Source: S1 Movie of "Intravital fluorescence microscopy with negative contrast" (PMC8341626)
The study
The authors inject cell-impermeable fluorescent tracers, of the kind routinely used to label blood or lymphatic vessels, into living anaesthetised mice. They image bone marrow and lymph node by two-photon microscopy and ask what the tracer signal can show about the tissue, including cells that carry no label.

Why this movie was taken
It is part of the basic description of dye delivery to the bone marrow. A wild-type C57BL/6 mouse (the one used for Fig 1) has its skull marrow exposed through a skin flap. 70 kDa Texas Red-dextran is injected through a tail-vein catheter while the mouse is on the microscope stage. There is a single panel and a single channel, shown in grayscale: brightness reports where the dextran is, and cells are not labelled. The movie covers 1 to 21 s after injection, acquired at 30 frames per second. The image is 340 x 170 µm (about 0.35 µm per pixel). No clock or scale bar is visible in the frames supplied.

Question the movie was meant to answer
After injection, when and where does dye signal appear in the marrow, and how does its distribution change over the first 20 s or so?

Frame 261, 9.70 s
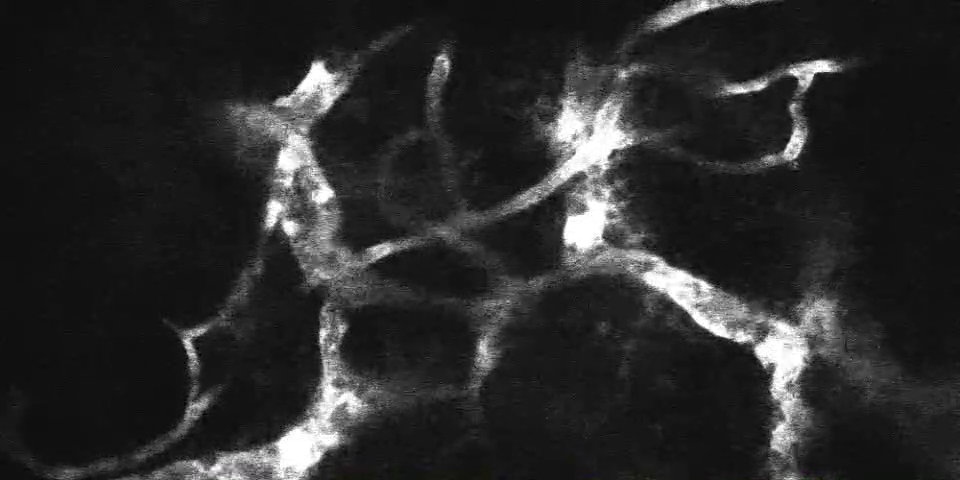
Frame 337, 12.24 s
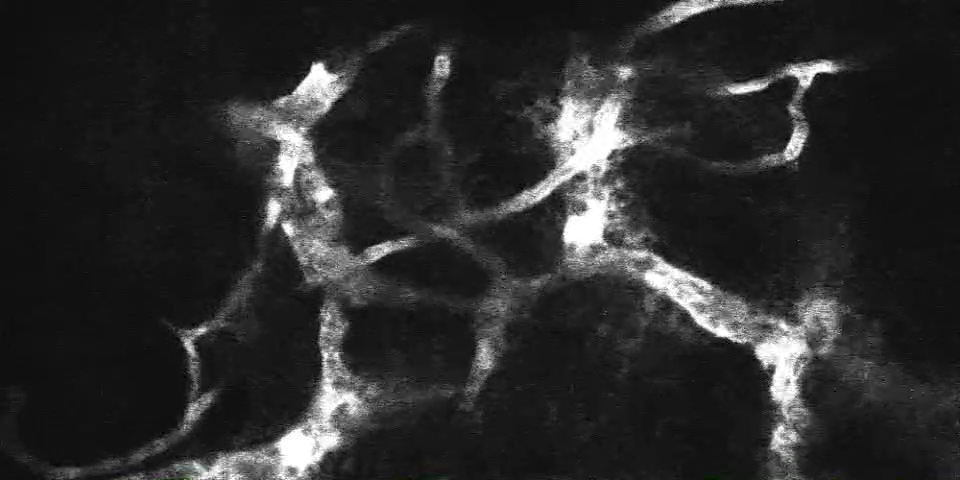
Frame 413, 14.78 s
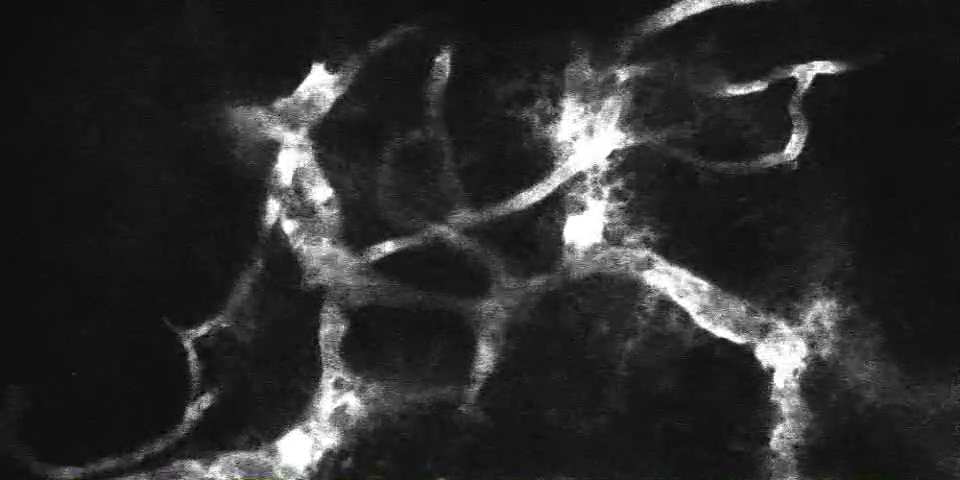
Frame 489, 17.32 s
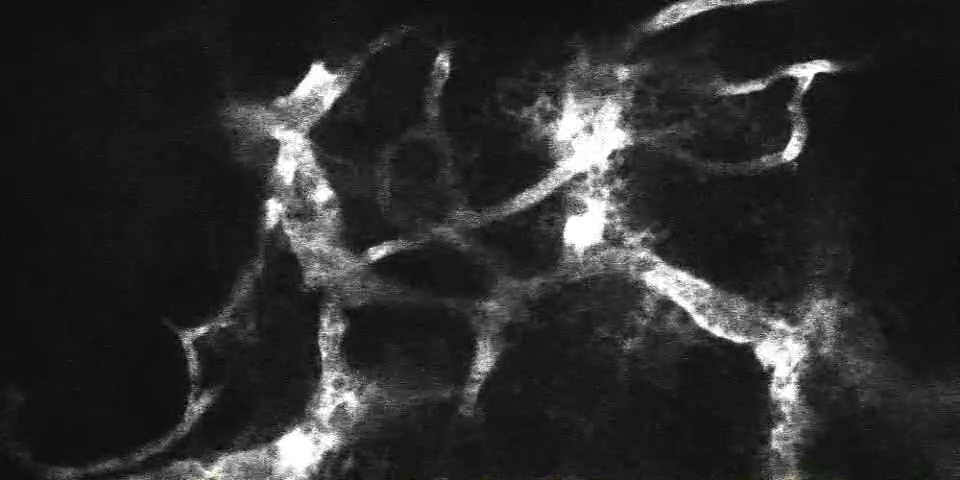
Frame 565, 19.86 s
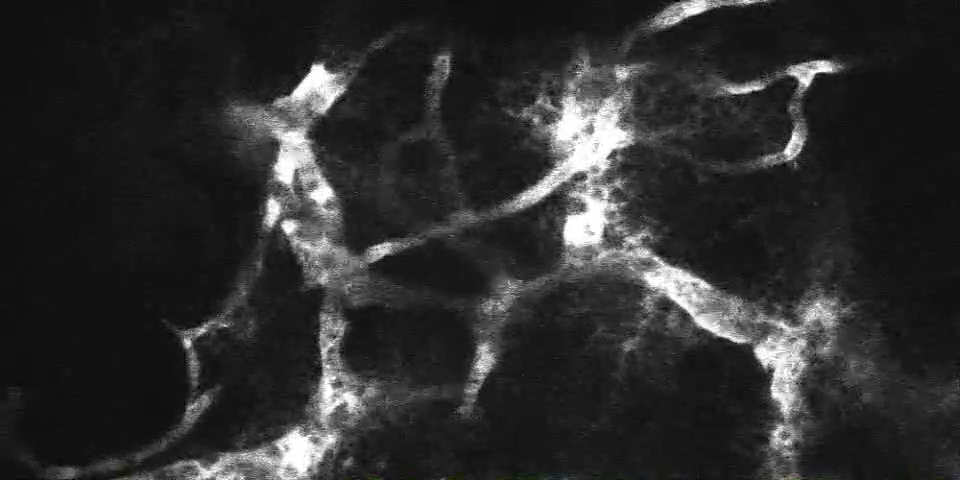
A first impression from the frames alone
Escaped dextran forms a strand-like track leading away from the broad sinusoid, longer than the mesh elsewhere. Seen: wispy signal appears below this wall, and from about 11 s an irregular strand runs roughly perpendicular to the vessel. By 15-16 s it can be followed for very roughly 20-25 µm, against the 8-14 µm reached by the honeycomb beside the arteriole's bend. Nearby marrow at a similar distance from the wall stays darker. Inference: the tracer may follow a preferred low-resistance path, such as a gap along a stromal cell process or reticular fibre, instead of spreading evenly. A slowly filling capillary or a tilted out-of-focus vessel would look similar. If it is interstitial, the marrow would have structured fluid routes, which the background does not describe.

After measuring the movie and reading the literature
Marrow leak strand is part dye, part background
In one place in a living mouse's skull marrow, leaking dye fills a broken chain of gaps out to about 22-24 µm from a vessel, no sooner than other marrow at that distance, and the far tip of the apparent strand was there before the dye.

What could not be tested comes first: this movie is one plane and one dye, with no vessel-wall, stromal or collagen label, so the cause of the strand is open. There is one strand in one mouse, and no comparable strand in the one other movie opened.

Dextran leaves marrow sinusoids within seconds. Below the broad sinusoid, an irregular bright line appears from about frame 300 and is clear by 15 s, in a stable, non-repeating recording. Part of it is new dye. At 20 s new signal reaches 24-27 µm from the wall, against at most 15-18 µm beside the arteriole bend. Its far tip is not: that spot is present before dye reaches the area and stays flat while the arteriole brightens; against its flanks it adds 0.7 grey levels to a starting contrast of 15.3. It is probably autofluorescent (inference).

The dye-filled part is a chain: leakage round dark cells at the wall, a dim link, and a bright node about 22 µm out. I first read the node as filling before the link, which would require supply from outside the plane. That was wrong as evidence. It holds at fixed brightness in 95-96% of shifted regions, but a narrow gap is dim and crosses a fixed threshold late. Scaled to each site's own 20 s level, filling runs outward in order, 9.6, 10.6, 11.8 and 13.0 s to half-level, and the node is later than the link in every one of 400 shifts. The chain is therefore compatible with passage through connected gaps in the plane.

That does not make it a preferred route. The node's half-time is no earlier than other brightened marrow at 20-24 µm (median 12.2 s), though that comparison includes haze. Distance-time fits do not separate flow from diffusion. What stands out is brightness, most simply a wider gap (inference). At 33 s the paper's Fig 1c shows an angular patch here, and at 4 min Fig 1d shows a honeycomb with bright pockets and no evident lumen. A small vessel or a dye-loading cell at the node is less likely but not excluded.

The second mouse shows ragged leakage and weak detached spots up to about 17 µm out, in a noisier movie.

The source reports immediate leakage and interstitial filling, without order or paths; PMC7736317 also reports immediate uptake. This is an ordinary example of uneven early filling. A labelled z-stack would settle the rest.

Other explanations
(a) Preferred low-resistance path along a stromal process or fibre (about 12%). For: longer reach than the mesh; outward order. Against: no earlier half-time than marrow at equal distance. Arrival fits do not separate flow from diffusion: at +20 grey linear 2.1 µm/s SSE 136.9, square-root D_app 15.6 µm²/s SSE 123.5; at +30 114.7 vs 116.6; these used fixed thresholds and so share the bias above.
(b) Slow capillary or tilted vessel (about 7%). For: a late-appearing segment near (460-500, 390-470) is a vessel. Against: no lumen at the strand in Fig 1c,d. Flicker does not discriminate (node 0.050; honeycomb 0.025-0.045; vessels 0.031-0.143).
(c) Node is a dye-loading or autofluorescent cell (about 9%). For: weak pre-dye signal, 25.3 vs 19.8; the paper says a few cells take up dye; its half-time is slightly late. Against: +82-86 grey in about 15 s is fast for uptake (inference).
(d) Drift, compression or display creating the whole appearance (about 2%): drift sub-pixel.
Out-of-plane supply of the node is not excluded, but no measurement now supports it.

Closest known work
PMC8341626 (source; opened): nearest. Same movie, immediate leakage that fills gaps between cells; does not describe order, reach or a strand.
PMC7736317 (opened, passages): 150 kDa dextran leaving calvarial marrow vessels in time-lapse; uptake starts immediately and fits two compartments. Same leakage; no cell-scale paths in the passages read.
PMC5598545 (opened, passages): 65-85 kDa dextran, calvarium; Nestin+ vessels leak less than Nestin- in normal marrow; minutes scale.
PMC8770570 (opened, passages): interstitial dyes give negative contrast in calvarial marrow; autofluorescent cells excluded from analysis. Supports pre-dye spots.
PMC5318670 (Bixel 2017): attempted, unavailable.
PMC6797508, PMC7046480: abstracts only; fibre-guided fluid transport, not marrow.
Left as new: only the local detail that one chain of gaps fills in outward order to about 22 µm within about 13 s.

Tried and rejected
Rejected after checking: 'node fills before its link' as evidence for out-of-plane supply. Fixed thresholds gave it (in-plane path at +20 opens 11.2 s vs node 9.2 s), but normalised times reverse it, and the normalised half-time path opens at the node's own time (13.2 s vs 13.2 s). Not discriminating: linear versus square-root fits, flicker. S2 quantiles with an 8-11 s vessel mask were contaminated by late-filling vessels and replaced by a 20-24 s mask; the first node search failed with a code error. The S1 detached-spot list also contains a late vessel at (460,410), so it is a rough rank.

